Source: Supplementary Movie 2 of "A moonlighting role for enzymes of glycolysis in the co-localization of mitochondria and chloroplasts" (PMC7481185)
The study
The authors map the protein partners of the cytosolic glycolytic enzymes of Arabidopsis thaliana, and use live confocal imaging of leaves to compare mitochondria and chloroplasts in wild-type plants and in plants lacking particular enzymes.

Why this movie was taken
It shows the pgam1/2 double mutant, which lacks phosphoglycerate mutase 1 and 2; companion movies show wild type and an enolase mutant. Mitochondria carry a mitochondrially targeted GFP driven by the UBIQUITIN10 promoter (cyan). Magenta is chloroplast autofluorescence, collected at 600-700 nm. Single panel, leaf tissue, ×63 water objective, one frame about every 0.86 s for about 1 min; the printed clock runs from 0 to 58 sec. There is a white scale bar, but its length is not given. Whether this clip was taken at the middle of the day or of the night is not stated.

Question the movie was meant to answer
How do mitochondria move over about a minute in this mutant, and how are they positioned relative to the chloroplasts?

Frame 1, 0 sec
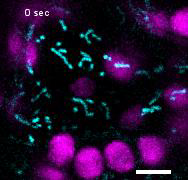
In this leaf tissue, mitochondria and chloroplasts share a thin layer of cytoplasm, probably pressed against the cell wall by a large vacuole. Cytosolic glycolysis links the two: triose phosphates exported by chloroplasts can be converted through 3-phosphoglycerate, which phosphoglycerate mutase turns into 2-phosphoglycerate; enolase and pyruvate kinase then yield pyruvate for mitochondrial respiration. This mutant lacks PGAM1 and PGAM2, so that step should be impaired. In other plant cells, mitochondria travel along actin using myosin XI motors and often pause beside chloroplasts, where short distances favour metabolite exchange. The movie tests whether their movement and pairing look normal without these enzymes.

At the start, matrix-targeted GFP marks discrete mitochondria: some are dots, while others are rods or long, bent and apparently branched chains, which may be single elongated organelles or several lying end to end. Many lie in chloroplast-free cytoplasm. The row of strongly autofluorescent chloroplasts has few obvious mitochondria along its edges, and the fainter, probably out-of-focus chloroplast at the centre has a chain close to its lower margin. Other mitochondria overlap chloroplasts, but one optical section cannot distinguish contact from stacking in depth. Pairing is therefore partial at most, and whether it reflects the mutation needs wild type; motility is not yet testable.

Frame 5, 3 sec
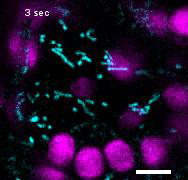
Mitochondria in this mutant are clearly motile, and neighbours behave differently: some run while others stay put. One rod emerges in chloroplast-free cytoplasm, glides to the edge of the large chloroplast beside it and then crosses it, advancing about half its own length per frame. It is not the rod seen there at the start, which had left within the first frame, as had the pair over the chloroplast near the right margin. Those overlaps were therefore brief passages, or out-of-plane shifts, rather than stable pairing.

Chloroplasts barely move, and the long chain in open cytoplasm only flexes, so bulk flow of the whole layer cannot explain the run. Myosin XI hauling along actin probably does, with the slower organelles tethered or off-track. The chain below the central chloroplast persists, a candidate for longer association. Another mitochondrion bends into a ring, then a C. Losing PGAM1 and PGAM2 has evidently not abolished motility; any change in speed needs wild type.

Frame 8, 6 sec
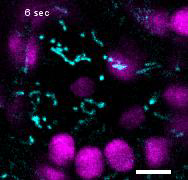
Successive mitochondria are following the same route, which makes a shared track likely. The rod crossing the large chloroplast has apparently continued off its far side with a second one alongside. Another then appears in the open cytoplasm behind them, reaches the same chloroplast edge and is now over it, covering roughly a body length per frame. An actin bundle passing over or under the chloroplast would explain this repeated one-way traffic, though identities between frames are inferred. The chloroplast looks more like something on the route than a docking site.

Other associations loosen too. The cluster at the faint chloroplast to the lower right has dispersed. One mitochondrion has left the central chloroplast in the opposite direction to the traffic. The chain below that chloroplast has curled into an open loop, but the short rod beside it still lies at the chloroplast's lower margin, as it has since the start, so pairing there is loosening only in part.

The long chain now meets its branched neighbour end to end. This could be contact or fusion; matrix GFP alone cannot show whether contents mix. The C-shaped mitochondrion has unfurled.

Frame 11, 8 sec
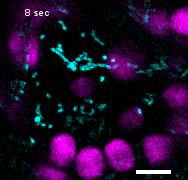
The mitochondrial cluster in open cytoplasm is being remodelled, and part of it now reaches onto the shared route. The branched mitochondrion beside the long chain opens into a loop, and within about a second a thin process stretches from it to the large chloroplast's near edge and over it. Myosin XI pulling a tubule along actin could do this, but a newly arrived mitochondrion overlapping the loop would look the same. A gap opened between chain and neighbour before they rearranged, so their earlier meeting was more likely contact than lasting fusion.

The rods over that chloroplast have cleared its far side, supporting through-traffic, yet two dots stay parked at its near edge. Another small mitochondrion creeps onto the faint chloroplast to the lower right. Chloroplasts therefore have both passing and lingering neighbours.

To the left of the loop below the central chloroplast, an arched mitochondrion resolves into a stationary dot and a departing rod. A dot already stood at that spot at 2–4 s, before the rod drew up to it, so two abutting organelles separating fits better than fission.

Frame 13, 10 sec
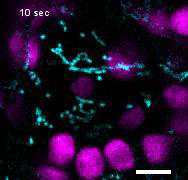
The shared route is drawing the remodelled mitochondrial cluster out into a line. The compact end of the long chain and the nearby looped mitochondrion become a V: one arm stays arched, while the other straightens toward the large chloroplast. The gap I noted closes within about a second, so these mitochondria part and re-meet repeatedly; fusion remains unproven.

Ahead of that arm, a thick mitochondrial segment passes from the chloroplast's near edge to its middle and beyond, trailing a thin, fainter strand. Myosin XI pulling on the leading part while the rear is held would produce this shape, and the strand favours a stretched tubule, though separate mitochondria lined up on one track remain possible. Two dots stay at the near edge, apparently off that track.

Elsewhere, the mitochondrion on the faint lower-right chloroplast slides along its margin and just off it. Beneath the central chloroplast, a short rod has kept its place since the start while the chain around it reshapes, so that margin appears to have one lasting neighbour among changing ones, if it is the same organelle.

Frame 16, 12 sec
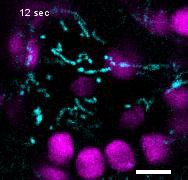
The mitochondrial line on the shared route has pulled free of the V and is stretching. Within about a second its rear detaches from both the long chain and the arch, slides a short way toward the large chloroplast and rounds into a bulb. Its front reaches further beyond the chloroplast's far side, as thick segments joined by thin strands or separated by gaps. Uneven myosin pull along actin on a partly held tubule could produce this beading, possibly ahead of fission; separate mitochondria in single file would look similar. The long chain and arch stay behind, so the V was probably contact rather than lasting fusion.

A second stream appears: a long mitochondrion sweeps in from the upper cell margin, ending alongside a rod that barely moves. Another reaches the right-hand chloroplast's upper edge, too recently to call pairing. Below the central chloroplast, a ring forms and is gone within about a second, while fragments regroup into an arc, so shape here changes faster than chloroplast position.

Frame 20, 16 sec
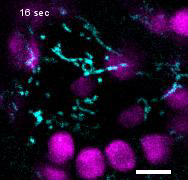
The line of mitochondria on the shared route has come apart, and its rear portion has re-joined the cluster. By 14 s the leading segments had cleared the large chloroplast, leaving only faint signal over it. The trailing part then ran onto the chloroplast within a second and has since stalled. This fits single file on one track, although fission of a stretched tubule remains possible.

A faint mitochondrion slid out from beneath the long chain and, with the arch, closed a ring touching the stalled line's rear. That link may be acting as a tether, but running off motors or actin would also stop it. Separation at 12 s was thus temporary.

The upper stream has advanced steadily to the same chloroplast, so two routes converge there, while one dot stays parked at its edge. At the right-hand chloroplast, a mitochondrion briefly stretched toward the lower-right chloroplast, then shortened or broke. Its base stayed at the chloroplast's upper edge, making longer association there more plausible.

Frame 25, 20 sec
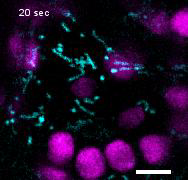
The stalled mitochondrial line has been released, and a second has joined it on the shared route. By 17 s the ring opens and a new process reaches from the arch toward the large chloroplast; within a second it separates and runs over it. The stalled line's rear bulb then parts from the arch, slides to the chloroplast's edge and onto it, so both lines now lie side by side across it. Movement resuming right after separation favours the tether I proposed, although myosin re-engaging actin could itself have broken the link. Two parallel lines suggest neighbouring filaments or a bundle.

The cluster is also being resupplied: a long, faint mitochondrion slides in from beside the left-hand chloroplast and merges visually with it, then a process bends down to the central chloroplast's upper margin.

The mitochondrion at the right-hand chloroplast's upper edge had gone by 18 s, so my suggestion of longer association there fails. One dot stays parked at the large chloroplast's edge, and an arc still borders the lower-right chloroplast.

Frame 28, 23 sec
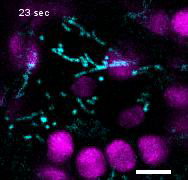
The shared route is now drawing in most of the resupplied cluster. By 21 s the arched mitochondrion has parted from the long chain and reaches the large chloroplast's near edge, while the process above the central chloroplast still hangs from the chain. Within another second that process has switched partner, joining the arch in a Y-shaped junction that then slides to the chloroplast's edge. The process straightens and its free end follows, so it is probably being towed by myosin-driven mitochondria ahead; its place above the central chloroplast was transient. Such rapid swapping favours reversible contact, though brief fusion and fission remain possible.

Ahead, the lower line crosses the chloroplast and clears its far side, moving independently of the junction. In the upper stream, a thin rod parts from the bulb ahead as new mitochondria close in behind. That rod occupies the place held since about 6 s by the one that barely moves, so it is probably parked beside the traffic, or off its track, rather than queueing. The parked dot holds its place, and the lower-right chloroplast keeps its neighbour, now more compact.

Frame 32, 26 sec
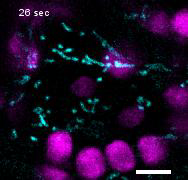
The Y-junction comes apart as its two arms go onto the large chloroplast separately, which favours reversible contact over lasting fusion. By 25 s the process has left the arch behind and runs as one line from above the central chloroplast onto the large one; the arch's end briefly rounds into a bulb. The process's rear then slides up to the chloroplast edge, and within another second the arch has stretched to meet it there while a gap opens between arch and long chain. Each arm probably has its own myosin-driven pull, so towing need not explain the whole movement.

The upper stream runs past the parked rod: its mitochondria bunch, then string out over the chloroplast as a faint strand, leaving the rod and a dot that have kept their places since early in the movie. Moving and parked mitochondria thus lie side by side here too, away from any chloroplast. The parked dot at the large chloroplast's edge barely moves amid this traffic. The lower-right chloroplast's neighbour curls into a hook and then resolves into several pieces, still beside it: prolonged proximity despite changing shape.

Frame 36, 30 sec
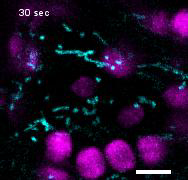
The shared route empties ahead while its rear is held back, which supports the tether idea. The front line thins as it crosses the large chloroplast, and by 29 s its leading mitochondria form a long strand reaching past the right-hand chloroplast; a second later only dots remain over the large one, including the parked one. Behind it, the arch scarcely advances. A short rod beside the long chain bridges to it by 28 s, and the chain straightens into a Y-shaped link. Contact with this slow cluster could be cancelling myosin's pull, but a motor stall would look similar, and the join need not be fusion.

To the lower left, a ring beside a bright mitochondrion opens into an arc, straightens and drifts clear as a separate rod: fission, or parting neighbours.

Mitochondria beside the central and lower-right chloroplasts change shape but stay close, so through-traffic and longer-lasting proximity coexist in this mutant.

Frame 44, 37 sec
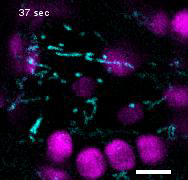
Mitochondrial traffic again runs against the shared route, and this time for longer, probably on oppositely oriented actin tracks. Below the central chloroplast, a thin mitochondrion lies along its lower margin at 32 s, arches down beside a tail hanging from the cluster there, then slides away toward the left cell margin. The tail left behind folds into a V, closes to a loop by 36 s and reopens; the cluster stays near the chloroplast while its partners change.

On the shared route, a strand now spans the large chloroplast while its hooked rear remains behind. A gap separates the long chain from the adjoining short rod by 31 s, yet this rear is not released, so the chain is unlikely to be the sole tether; the short rod may hold it, or its motors may be inactive.

The lower-right chloroplast keeps one mitochondrion at its upper margin while a neighbour stretches toward the right-hand chloroplast. That pairing has now lasted well over ten seconds, but the cluster at the central chloroplast's lower margin and the dot parked at the large chloroplast's edge have kept their places since the start, so they are the more durable associations.

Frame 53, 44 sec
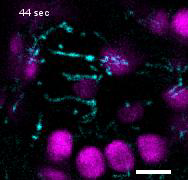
The mitochondrial cluster below the central chloroplast is acting as an anchored hub that sends out a long process. The cluster barely moves, but from 42 s a thin process grows along the chloroplast's lower margin and, by 44 s, past it toward the left cell margin, longer than the scale bar. Myosin XI pulling one tip along actin while the base is held fits best, although a separate mitochondrion sliding out of the cluster would look similar. A rod also approaches from the opposite side and meets the tail at 43 s, so it may be resupplying the cluster.

Above the same chloroplast, a long mitochondrion reaches the edge by 39 s, then slides more slowly along the upper margin. The chloroplast is now flanked on both sides: by a newcomer above, and below by the hub that has held its place throughout.

On the shared route, the held rear rounds into a bulb and stays put while others bypass it, favouring a local anchor or inactive motors over a general block. The lower-right chloroplast keeps its dot as the stretched neighbour leaves.

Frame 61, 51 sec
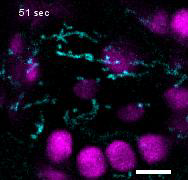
The process drawn from the hub below the central chloroplast has come free. By 47 s a gap separates them and the process slides toward the left cell margin, then slows within a second or two, while the hub keeps its place as a curved tail. Fission of a pulled tubule would fit, but a separate mitochondrion sliding out is equally possible, so my "anchored tubule" reading is weaker.

Above the same chloroplast, the flanking mitochondrion leaves in the opposite direction: it creeps until 47 s, stretches to the large chloroplast's lower edge at 48 s, then follows with its rear, leaving small fragments behind. That pairing was therefore temporary.

On the shared route, a strand links the held bulb to the large chloroplast at 47–48 s, then parts by 49 s; the bulb stays, so its anchor or motor inactivity persists. The upper stream advances to that chloroplast. The lower-right chloroplast's dot slides along its margin without leaving, after nearly half a minute there. The left-hand chloroplast has itself slid slowly along the cell margin, so chloroplasts are not wholly fixed either.

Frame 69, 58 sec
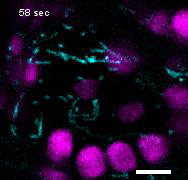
Mitochondria keep streaming past anchored ones, and one long chloroplast pairing ends. The dot on the lower-right chloroplast stays until 52 s, slips off its margin by 53 s and leaves only faint signal nearby, so that association was long but temporary. The dot at the large chloroplast's edge and the hub at the central chloroplast's lower margin outlast it.

The upper stream stretches onto the large chloroplast at 54 s and slides over it, probably under myosin XI pull. A hooked mitochondrion swings down to touch the held bulb at 56 s, then parts and reaches the chloroplast's edge by 58 s. The bulb repeatedly parts from and re-meets the long chain yet hardly advances, favouring a local anchor or inactive motors over tethering by the chain.

Below the central chloroplast, the hub bends into a U with one end still at the margin; a strand briefly bridges toward the left-hand process at 56 s, then breaks.

In this mutant, then, motility is vigorous and most chloroplast proximity is brief, with a few lasting neighbours. Whether losing PGAM1/2 causes this needs wild type.

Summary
In this leaf tissue, mitochondria move through the cytoplasm around slower chloroplasts, probably hauled by myosin XI along actin. From 3 s, individual mitochondria run while neighbours stay put, so bulk flow of the whole layer cannot explain the movement. One shared route crosses the large chloroplast. On it, mitochondria draw out into a line (8–12 s), come apart, stall (16 s), and restart as two parallel lines (20 s). A second stream joins from the upper cell margin, passing a rod that stays parked.

From about 30 s, the rear of the route barely advances and rounds into a bulb while others bypass it, which suggests a local anchor or inactive motors. Traffic also runs the opposite way, briefly at 4–6 s and for longer from 32 s. Below the central chloroplast, a lasting hub appears to extend a long process (42–44 s) that is separate by 47 s. Junctions form and break within seconds. Most chloroplasts hardly move, although one near the left margin slides about half a scale bar over the movie. Losing PGAM1/2 therefore leaves mitochondrial transport active.

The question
Motility is clear: mitochondria run, stall, stretch and swap partners, often covering half to a full body length per frame (3–12 s, 20–26 s, 54–58 s). Pairing with chloroplasts is weak. About a fifth of the mitochondrial signal lies over a chloroplast or within 0.15 of a chloroplast diameter of it, no more than that zone's share of the area predicts, and most encounters are passages. The lower-right chloroplast's dot stayed nearly half a minute, then left by 53 s. A dot at the large chloroplast's edge and a short rod, later a hub, at the central chloroplast's lower margin last from 0 to 58 s, if each is one organelle.

In the companion wild-type clip, about three quarters of the signal lies in the same zone, which covers about two fifths of that field, and signal near chloroplasts keeps its place longer than signal elsewhere; some wild-type mitochondria still travel. In the mutant, nearness to a chloroplast gives no such advantage. This fits later work from the same research line describing a phosphoglycerate mutase–enolase–pyruvate kinase complex that helps hold mitochondria to chloroplasts (PMC9553893). The clips are single fields at different magnifications, with day or night unstated here, and one optical section cannot prove contact, so the comparison supports but does not establish a mutant effect.

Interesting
First, some mitochondria stay parked beside heavy traffic. Most do so in chloroplast-free cytoplasm, including several dots and a rod near the upper stream, so parking does not require a chloroplast. They could be tethered to the ER or plasma membrane, or lack active motors. In wild-type mesophyll, slow wiggling on chloroplasts persists when actin is disrupted (PMC7935954). I am confident they stay, but unsure why. Imaging ER and actin markers, and disrupting actin, would help; optical trapping could test for a physical tether.

Second, mitochondria here are often long rods and chains, whereas the wild-type clip shows mainly dots, and they repeatedly join, stretch into thin strands and separate (10–12, 20–26, 56 s). In seedlings, darkness and low sugar favour elongated mitochondria, and thin extensions and beading have been tied to ER contact (PMC4585081), so physiology as well as genotype could contribute. The junctions could be brief contact, or fusion and fission that mixes matrix contents. I favour contact, with moderate confidence. Photoconverting one mitochondrion's matrix would show any mixing, and DRP3 mutants would test fission.

Third, the row of strongly autofluorescent chloroplasts has few obvious mitochondria along its edges throughout, and the moving mitochondria stop along a fairly sharp line short of it. Those chloroplasts may therefore lie in a neighbouring cell or at another depth; confidence is moderate at best. Fast z-stacks with a plasma-membrane marker, in mutant and wild type, would separate these.

